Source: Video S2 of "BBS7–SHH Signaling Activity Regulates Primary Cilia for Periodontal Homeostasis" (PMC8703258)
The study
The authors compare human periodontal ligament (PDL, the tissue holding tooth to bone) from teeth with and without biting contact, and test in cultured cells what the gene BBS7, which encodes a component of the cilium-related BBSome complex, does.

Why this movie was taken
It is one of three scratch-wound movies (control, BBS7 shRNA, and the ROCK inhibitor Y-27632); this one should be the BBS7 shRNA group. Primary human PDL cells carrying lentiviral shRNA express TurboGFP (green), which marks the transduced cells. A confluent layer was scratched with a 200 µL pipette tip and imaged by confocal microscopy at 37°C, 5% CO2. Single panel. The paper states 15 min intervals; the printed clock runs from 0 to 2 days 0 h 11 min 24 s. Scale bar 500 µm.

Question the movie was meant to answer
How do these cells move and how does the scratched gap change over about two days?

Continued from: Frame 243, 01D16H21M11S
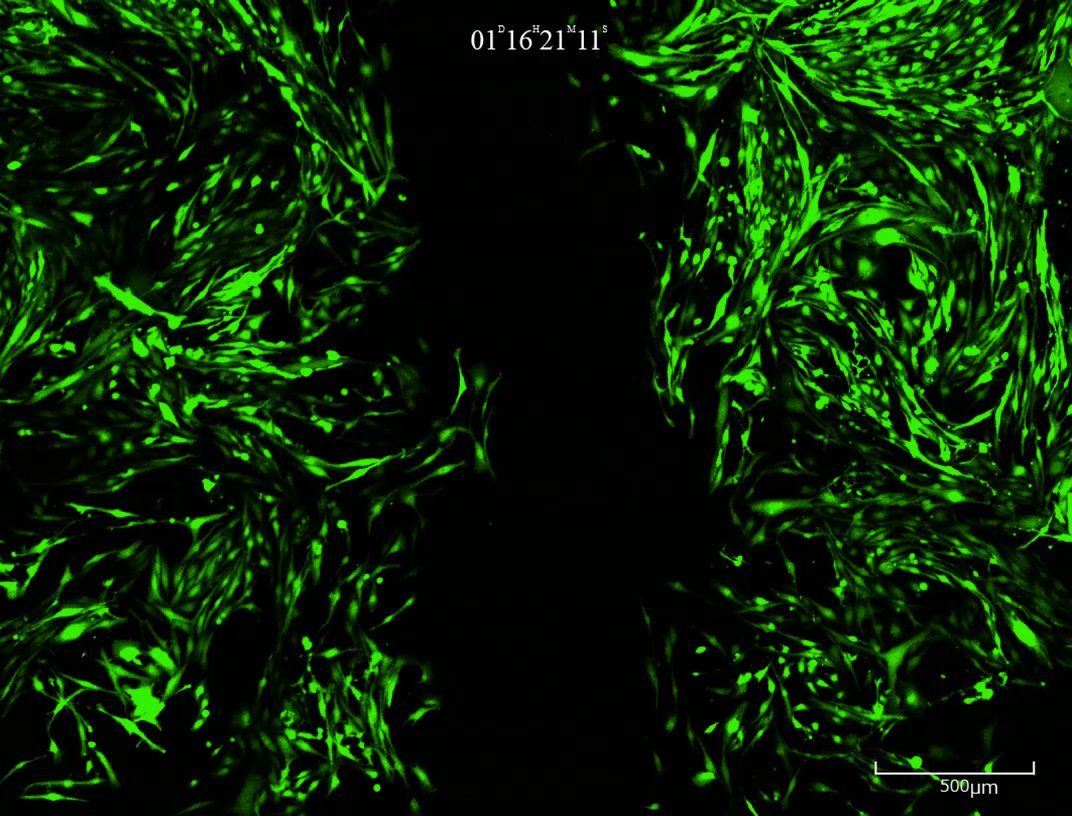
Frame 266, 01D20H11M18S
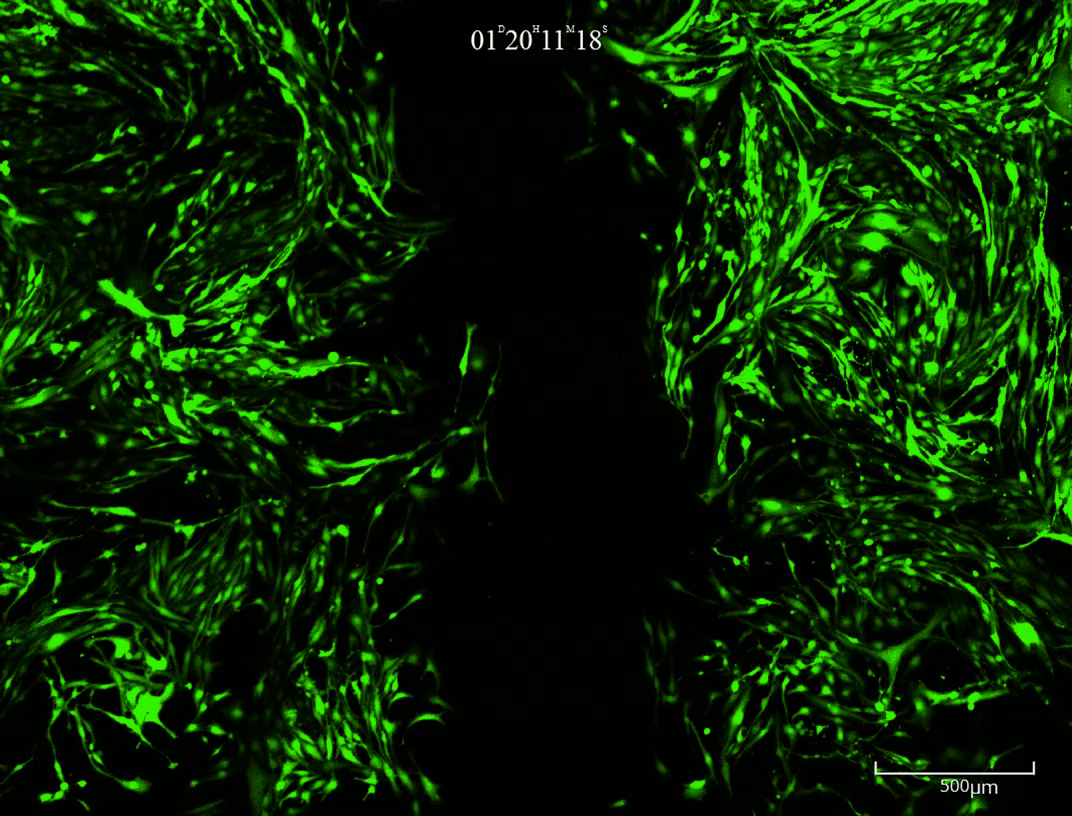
The cells are re-extending in several places and still dividing close to the front, but this again serves attachment and alignment more than closure, and most labelled fronts remain about 0.65–0.7 mm apart. Opposite the swirl, the two leading spindles shift and lengthen along the wound by roughly 70–80 µm with little gain across it. Just behind them a cell rounds into a sphere by about 41 h, becomes two-lobed by about 43 h and spreads as two daughters, so new cells fill in behind the leaders instead of passing them. A fine process farther along that margin does reach about 80–100 µm into the gap, and a swirl-side cell extends obliquely by about 40 µm, so protrusion toward free space still occurs, mostly without the body following.

The dense mass far behind the margin sends out several arms, and the round bodies beside it spread, so its collapse was at least partly reversible. Below the swirl, the bright spindle I described as breaking into lobes is drawn out again by about 42 hours, which argues against death.

Inside the swirl, dim cells gradually occupy the open centre, showing that cells can enter small spaces. The lower bundle instead draws into a thick, branched knot, probably as adhesions slip under shared myosin tension.

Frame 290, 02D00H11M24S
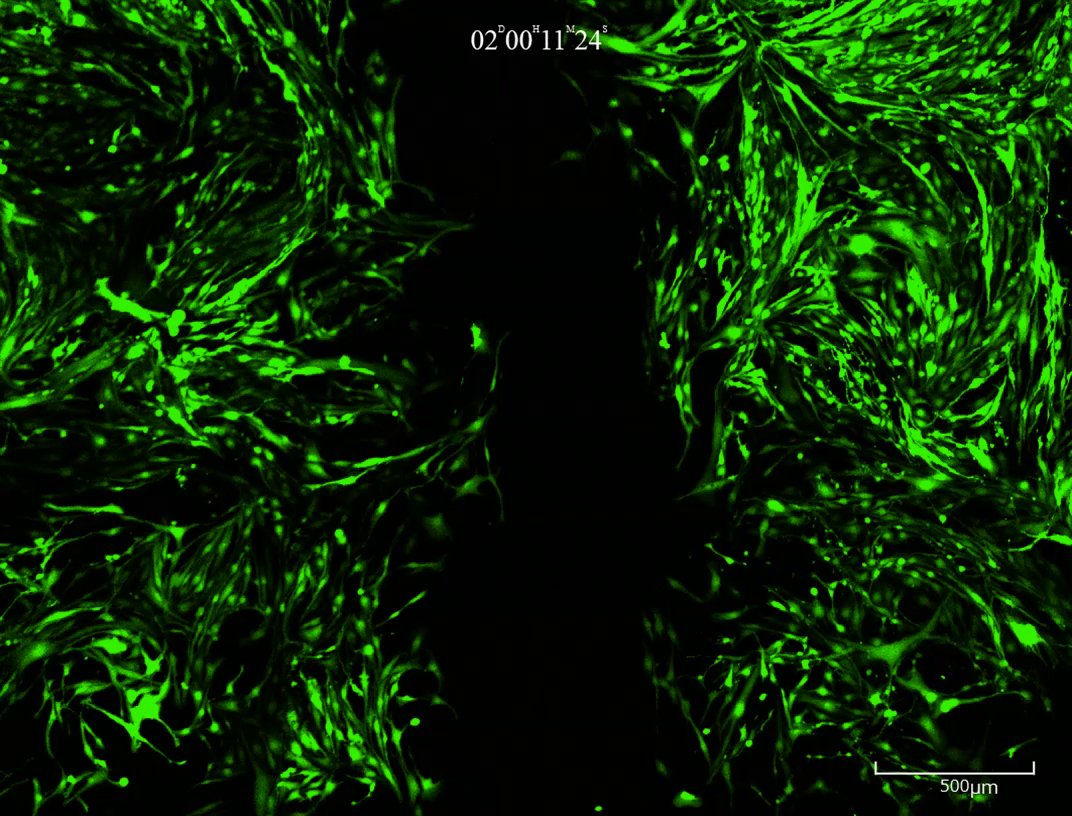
The cells end the movie still motile but without closing the wound: most labelled fronts remain about 0.6–0.7 mm apart, after starting just over 1 mm. Opposite the swirl, the bright leading spindle holds its forked shape until about 46.5 hours, then collapses into a compact body within roughly 30 minutes and by the last frame is lumpy and lengthening again. Adhesion failure under myosin tension or rounding before division could explain this; no pair of daughters is seen. Its neighbour, the slender daughter of the earlier division, stays stretched along the wound.

Protrusion persists elsewhere. The fine process farther along that margin and an edge cell below the swirl each reach about 70–80 µm farther into the gap, with the cell bodies following by less. Below the swirl, the bright spindle spreads into a branched cell, confirming it was viable, while aligned spindles fill more of the swirl's interior.

Over two days the margin opposite the swirl has gained about 0.27 mm and the swirl side about 0.14 mm. In the control movie a wound of similar width is bridged over most of its length by this time, so these cells close theirs far more slowly. Division, spreading and protrusion all continue; what is scarce is persistent travel into the gap.

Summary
Periodontal ligament fibroblasts crawl by extending actin-rich processes, anchoring them, and pulling the body forward with myosin. A scratch should turn these cycles toward free space. Here most edge cells spent the first 10 hours retracting, rounding and re-extending, often along the wound, and the gap stayed near 1 mm. From about 11 h one group on the margin opposite the swirl began to advance. At about 21 h three of its leading cells rounded, divided and spread again within about two hours, and the lone cell ahead of the other margin also divided. The group kept its lead to about 0.4 mm beyond its starting edge, with aligned spindles trailing behind it, but its leaders turned along the wound, and another of them divided at about 36 h. Meanwhile labelled cells filled many dark patches and strengthened their streams. At 48 h the wound remained open, mostly 0.6–0.7 mm wide. Division, spreading and alignment thus persisted, while sustained travel into the gap was uncommon.

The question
This movie shows slow, uneven narrowing without closure: about 40% of the width was covered, at roughly 6 µm per hour on the margin opposite the swirl and 3 µm per hour on the swirl side. Cells moved mainly as loose streams or scattered individuals, often changing heading. Many rounded cells were in mitosis; others let go, collapsed and spread again. In the authors' control movie, a wound also about 1 mm wide narrowed to about 0.5 mm by 18 h and 0.25 mm by 27 h, and was bridged over most of its length by 48 h. At 18 h the gap here was still about 0.95 mm. The difference is large and fits impaired migration after BBS7 loss. It remains one field against one field, the control layer held more labelled cells at the start, and the treatment is not confirmed by the image. Cilia, adhesions and myosin are unlabelled, and unlabelled cells could lie ahead of the visible fronts.

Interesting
First, the layer kept dividing while the wound stayed open. Labelled cells became much denser behind both fronts, and spheres repeatedly pinched into two spreading daughters, including at the leading edge. The wound therefore stays open despite continuing division, and cells pause for about two hours at the front each time they divide. GFP accumulation in dim cells may add to the apparent increase. EdU labelling, or mitomycin C in both groups, would separate proliferation from migration.

Second, spindles converged on a focus near the swirl-side margin from about 14 h to the end, while the nearby swirl filled. Such a stable focus may be a defect in the cells' alignment, where contractile forces balance and hold edge cells back. The pattern is clear and the mechanical role is a guess. The control layer also forms streams and a swirl at its margin yet closes, so alignment alone does not stop migration. Traction-force mapping, or laser cutting of the stream, would test it.

Third, leading spindles and newborn daughters often turned along the wound. In other cells, loss of Bbs4 or Bbs6 gives poor lamellipodia, slow wound closure, raised RhoA activity, misplaced focal adhesions and slow re-attachment after division [PMC3766180], and fibroblasts lacking the ciliary protein inversin lose directional migration and cilium orientation [PMC3620528]. Either route could apply here. I am fairly sure of the behaviour, not of its cause. Paxillin and ARL13B imaging with tracking, in control, knockdown and shRNA-resistant BBS7 rescue cells, and Y-27632 added to the knockdown, would test it.

